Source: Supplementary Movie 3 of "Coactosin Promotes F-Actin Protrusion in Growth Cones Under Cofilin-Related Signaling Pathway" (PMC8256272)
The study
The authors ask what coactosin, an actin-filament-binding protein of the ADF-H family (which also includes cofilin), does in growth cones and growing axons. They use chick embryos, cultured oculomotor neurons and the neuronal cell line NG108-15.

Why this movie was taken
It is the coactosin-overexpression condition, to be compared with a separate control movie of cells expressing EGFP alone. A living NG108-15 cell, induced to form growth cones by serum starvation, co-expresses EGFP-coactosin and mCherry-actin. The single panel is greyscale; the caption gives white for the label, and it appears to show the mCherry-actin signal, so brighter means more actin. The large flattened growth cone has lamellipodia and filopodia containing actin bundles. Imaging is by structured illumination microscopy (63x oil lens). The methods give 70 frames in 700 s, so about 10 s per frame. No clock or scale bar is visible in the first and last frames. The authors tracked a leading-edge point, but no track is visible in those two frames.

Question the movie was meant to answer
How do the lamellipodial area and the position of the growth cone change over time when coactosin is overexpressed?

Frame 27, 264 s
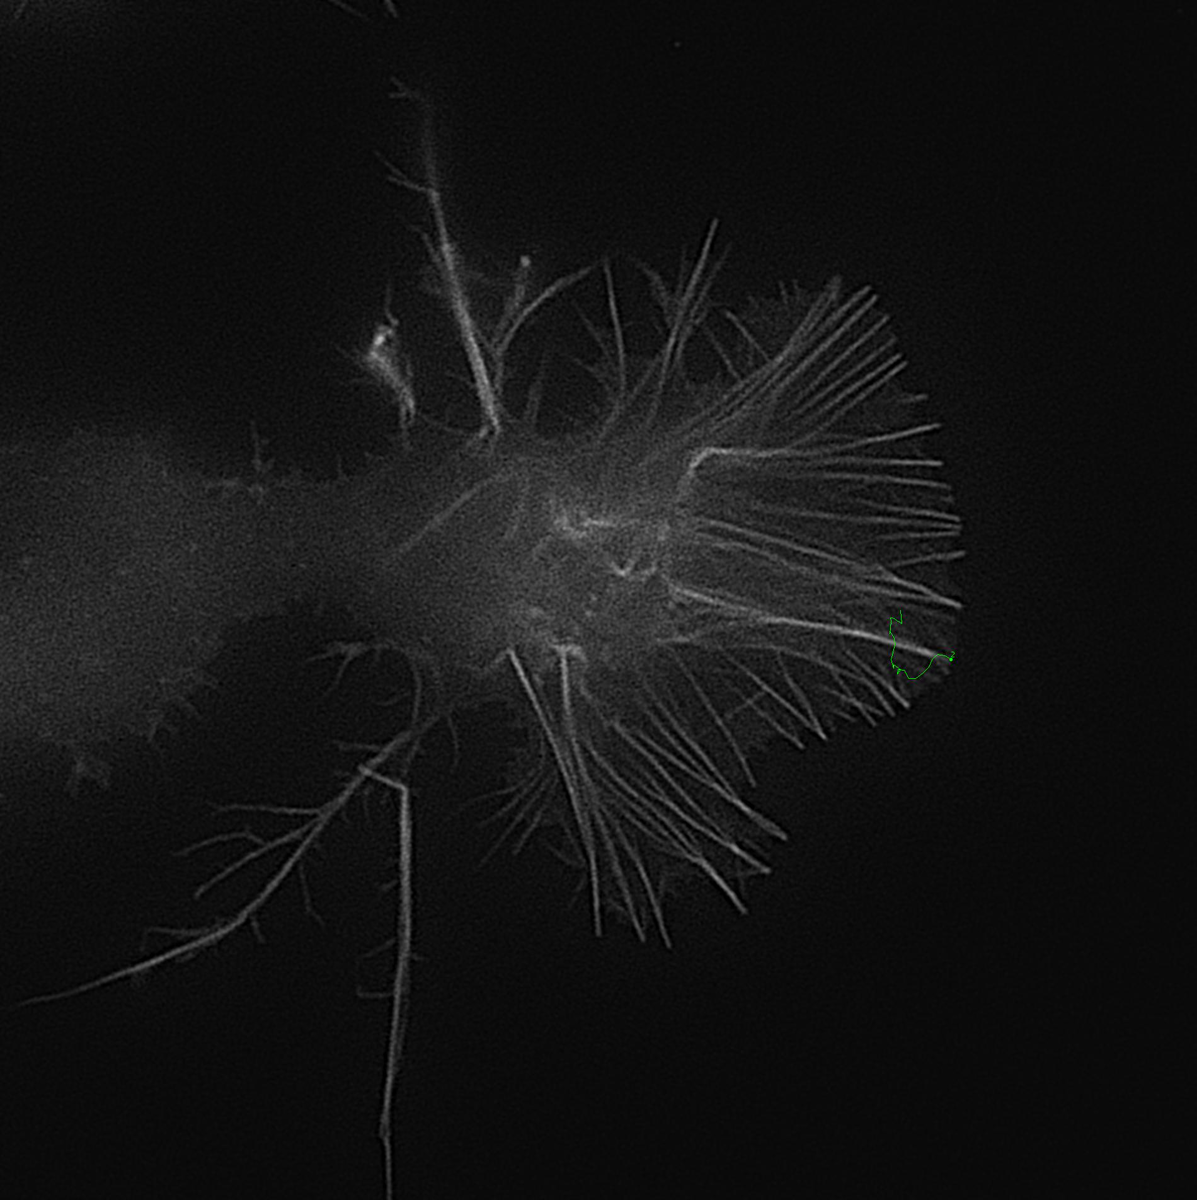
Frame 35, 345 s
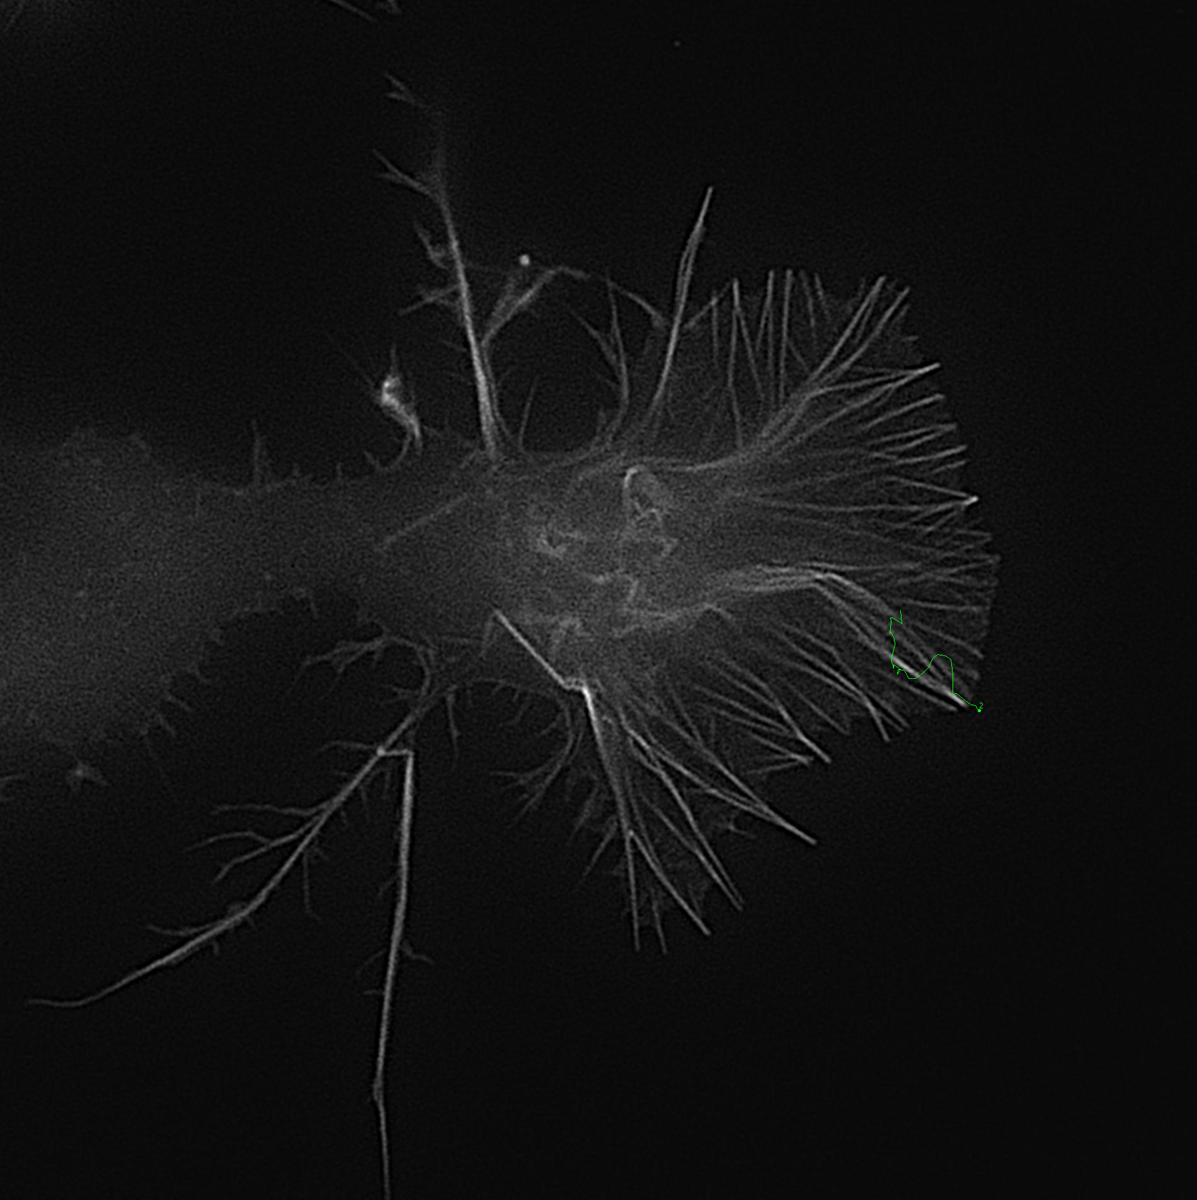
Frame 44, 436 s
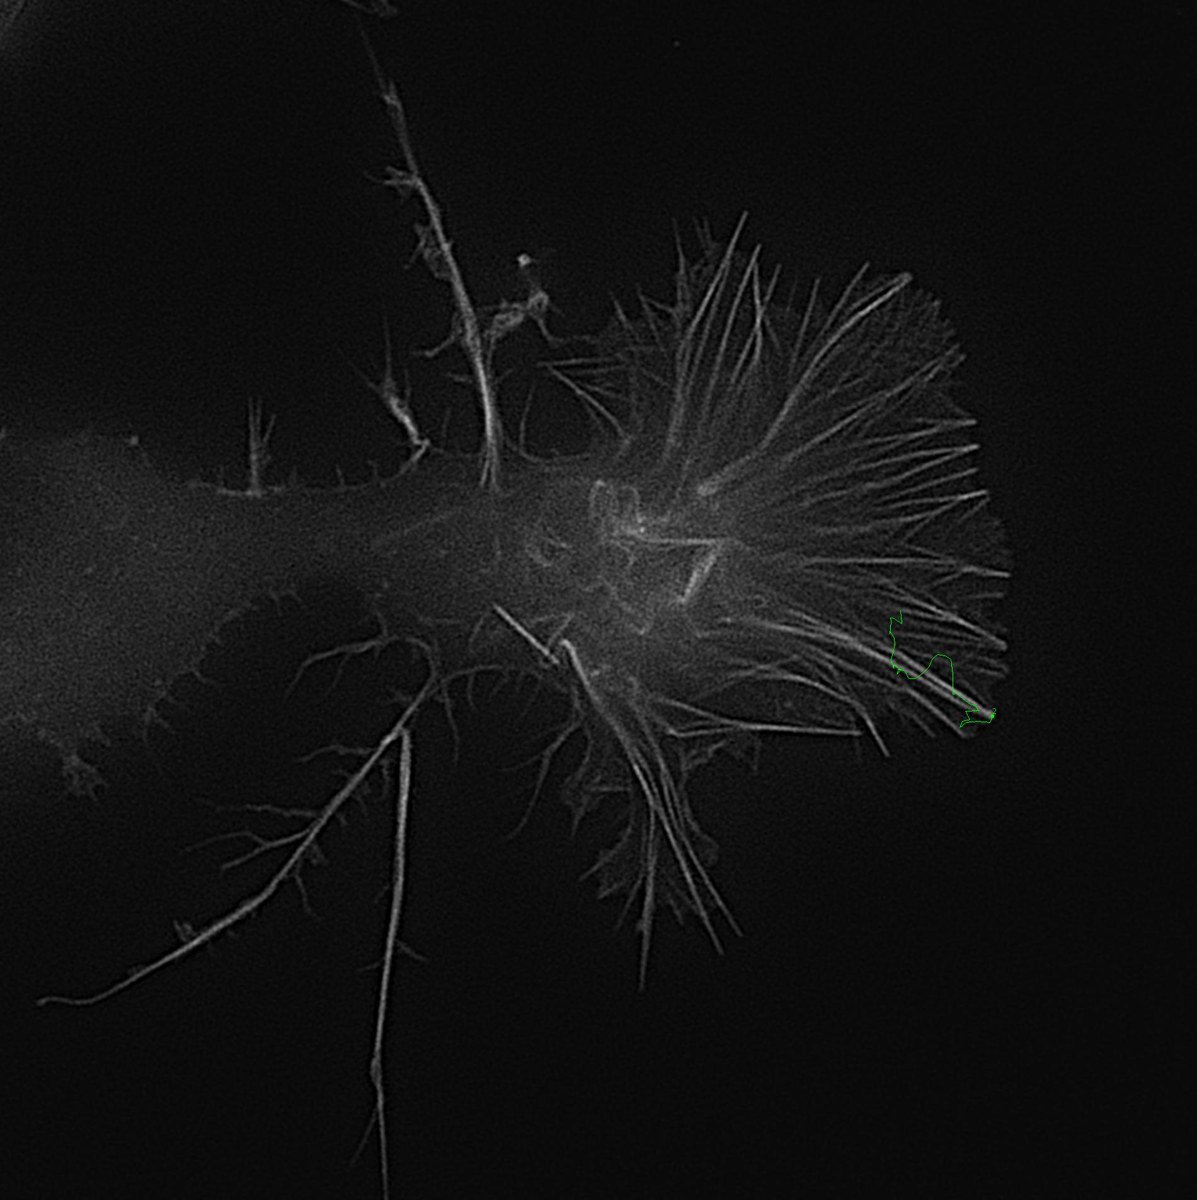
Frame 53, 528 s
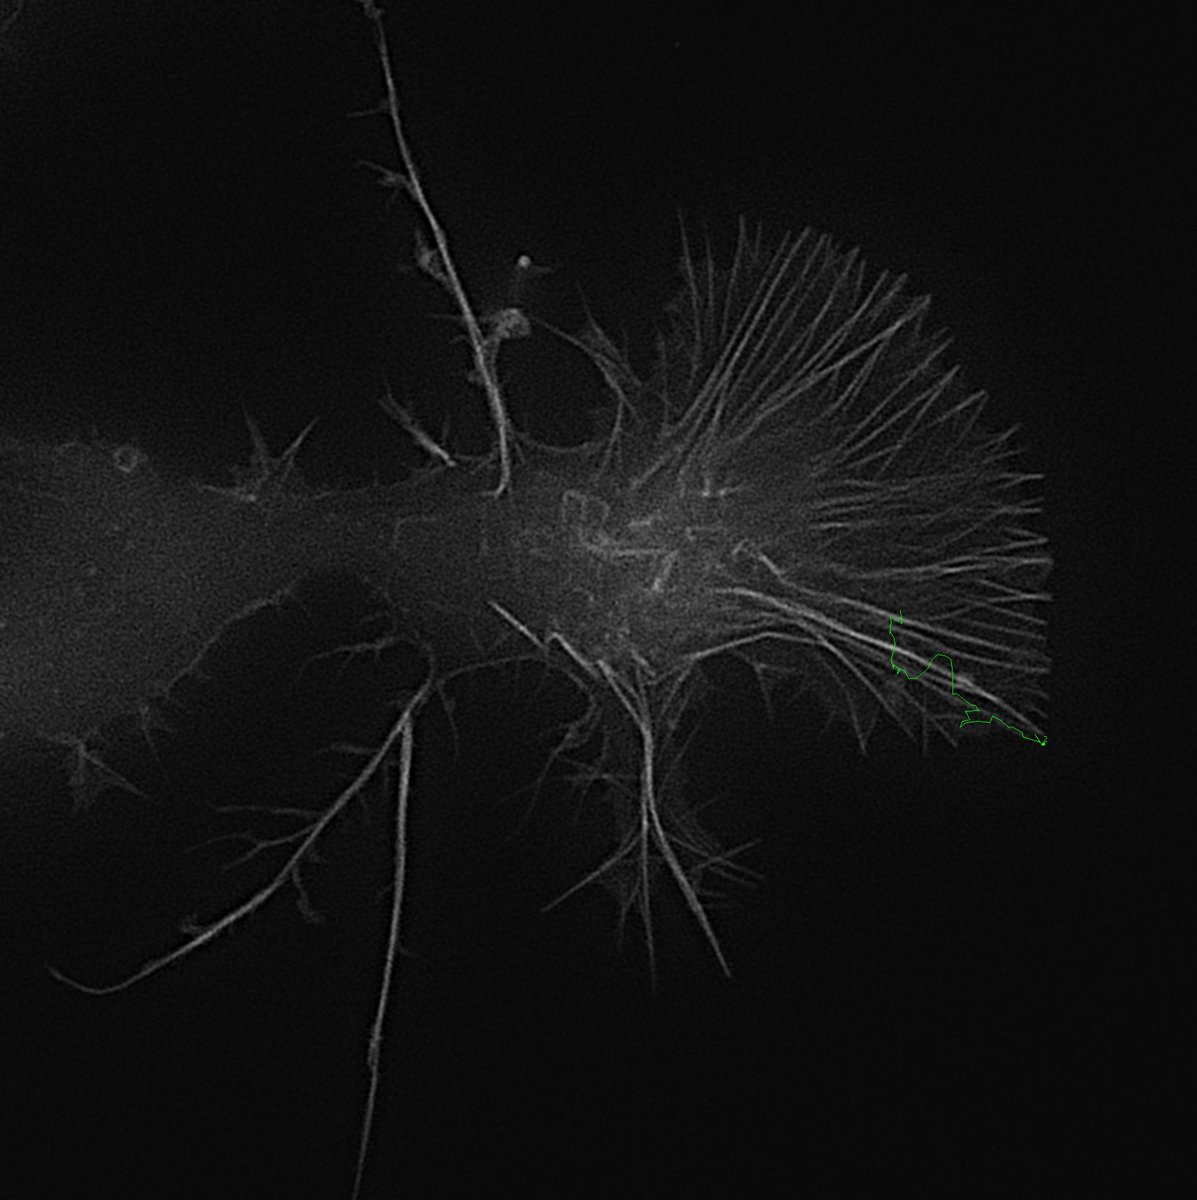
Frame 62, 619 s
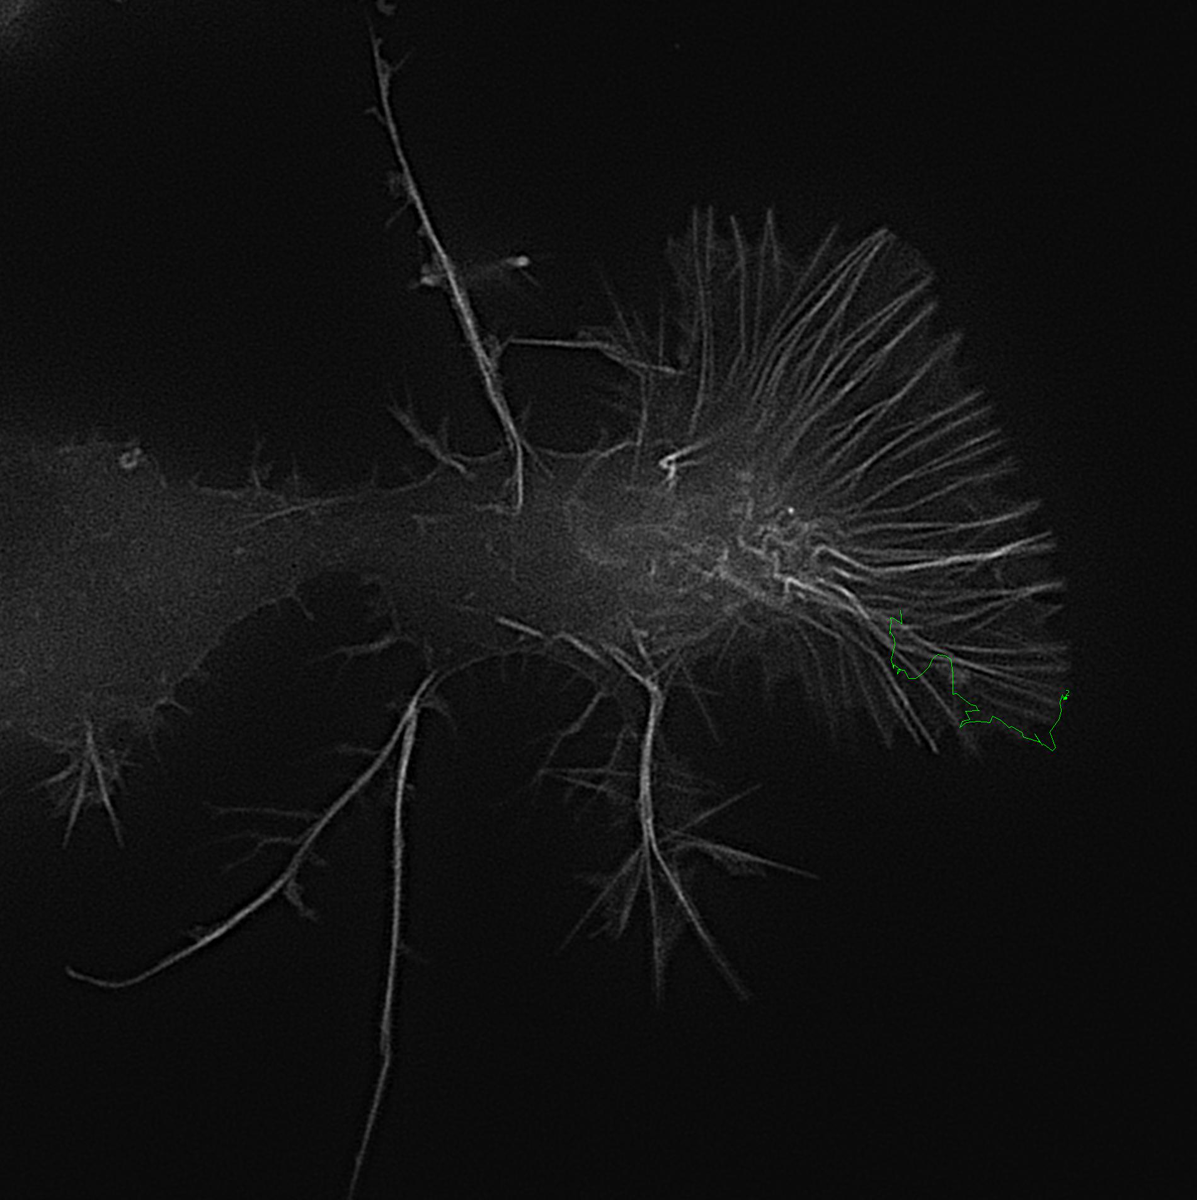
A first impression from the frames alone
A straight actin rod stays nearly fixed in the neck for almost five minutes while the growth cone moves past. Seen: from about 294 to 578 s the rear end of this rod stays in nearly the same place, apart from small shifts, while the distal front advances by many micrometres and other fragments move inward at about 2-5 µm per minute. The rod thins and its outer end breaks away from the lobe bundle, yet it stays straight. Inference: it has left the flow, probably by adhesion to the substrate, and may be a tether that marks where neck consolidates. It could also be protected from severing by coactosin. Earlier notes treat severed pieces as flowing or vanishing, not as anchored.

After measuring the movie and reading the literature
Broken actin rod stalls in growth cone neck
In one cell, an actin rod broken off the edge of a growth cone stalls for almost five minutes in the slow-moving neck, where it swings and shortens; whether anything holds it there was not tested.

What cannot be said comes first. There is no adhesion marker, reflection image or speckle label, so why the rod stalls is untested. All firm measurements are of one rod in one cell; Video_1 proved to be the same cell in two colours.

The rod is the rear of the bundle bordering the lower lobe. Its inner end was swept inward at about 3 µm/min over frames 17-30, then stayed within 0.55 µm rms (range 1.1 x 1.9 µm) over frames 30-58 while the front advanced about 5 µm. A fixed spot rules out stage drift. The rod kinked and broke from the lobe bundle and shortened from 103 to 54 px between frames 36 and 58. It also swung from 60° to 34°, back to 51° and on to 23°, which argues against adhesion along its length.

Its stillness is not exceptional. Neck patches moved 0.2-0.5 µm/min against 1.5-2.5 in the periphery, and the lower neck edge moved as far as the rod's inner end over frames 30-58 (16-29 px against about 20 px). Three of three fragments followed into this neck slowed or stalled: this rod, a fainter rod on the upper flank, and the next hook-shaped piece. I therefore favour delivery into a slow zone, at about 65%.

Several results go against me. Stepwise motion of rod and neck correlates weakly (0.08-0.58), and after frame 58 the rod moved distally by 30 px in x while two of three neck patches moved 4 px. My earlier statement that it rode with the neck used patches mostly containing the rod, and is withdrawn. A pivot at the inner end that later lets go remains possible (about 15%).

Coactosin protection is untested. On bright ridges the rod is close to neighbouring lower bundles, but heavily saturated early. On unsaturated pixels it is richer than other ridges until about frame 62 (0.70-1.12 against 0.47-0.63), then equal. Yet it shortened throughout. In the single EGFP-control cell a folded bundle persists on the neck, but it drifts and its inner end could not be tracked, so this is only a partial match.

Whether the rod is lost at its outer or inner end is unresolved.

The source paper does not mention this in the text read or in Figures 3 and 4. The nearest paper opened, PMC3705140, shows bundles kinking, breaking and folding onto the C-domain margin in the same cell line. What remains as new is one timed track of a remnant beside an advancing front: a new case of a known kind, of low interest.

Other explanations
1. Adhesion along the whole rod (tether): about 5%. Against: it swings 26° one way, 17° back and 28° again while stalled, and later moves distally. For: none measured.
2. Adhesion at the inner end only, as a pivot that later lets go: about 15%. For: the rod turns about a near-stationary end, and after f58 moves faster than most neck patches, as after a release. Against: the point wanders 1-2 µm, no more fixed than the neck edge. Not testable without a marker.
3. Protection by coactosin: about 10%, untested. Two measures disagree. By bright-ridge median, rod coactosin/actin is 1.0-1.4 up to f52 against about 1.0 on lower bundles, and 0.65-1.1 from f56 (54-79% saturated early). By unsaturated pixels, it is 0.70-1.12 up to f62 against 0.47-0.63 on other ridges, which goes against my reading, then equal (0.57-0.60 vs 0.59-0.64) from f63. The comparison pool includes coactosin-poor young bundles. Against: the rod shortens while coactosin-rich, and a folded bundle persists in the EGFP control cell, which may still have endogenous coactosin.
4. Rearward sliding with loss at the inner end: about 15%, a variant of the best explanation. For: the break and hook move inward together. Against: a texture feature stays about 40 px from the inner end, f46-57. Unresolved.
5. Stage drift: excluded.

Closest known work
PMC3705140 (passages opened), nearest: in NG108-15, actin bundles merge, kink, apparently break or sever, and fold onto the C-domain outline as an actin-rich barrier ('fold collapse'). Same: cell line, kink/break, folded remnant at the central margin. Differs: whole growth-cone collapse with LifeAct; here one side lobe is lost while the front advances. What is left as new: the timed track of one remnant beside an advancing front; I did not see such a track in the passages read.
PMC9068697 (passages opened): cofilin-rich filopodial bases bend at the fascin/cofilin transition, a possible reason for kinks; no neck rod in the passages read.
PMC3823856 (abstract opening only): forward translocation of the C-domain cytoskeleton; only loosely relevant.
PMC3281045 (abstract only): depolymerisation spread through the peripheral domain.

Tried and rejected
Rod-axis kymographs in the main movie and both channels of Video_1: mixed by window, edge-biased and saturated. Late neck patches as proof of co-movement: withdrawn, most contained the rod (compare). Two upper-neck patches (400,500) and (450,480) gave paths of up to 100 px or inconsistent motion and were not used. Control inner end: tracker jumps between overlapping bundles. Upper-rod tracking is faint, with outliers. Coactosin ratio: two methods disagree. Video_1 as a repeat: rejected, same cell.

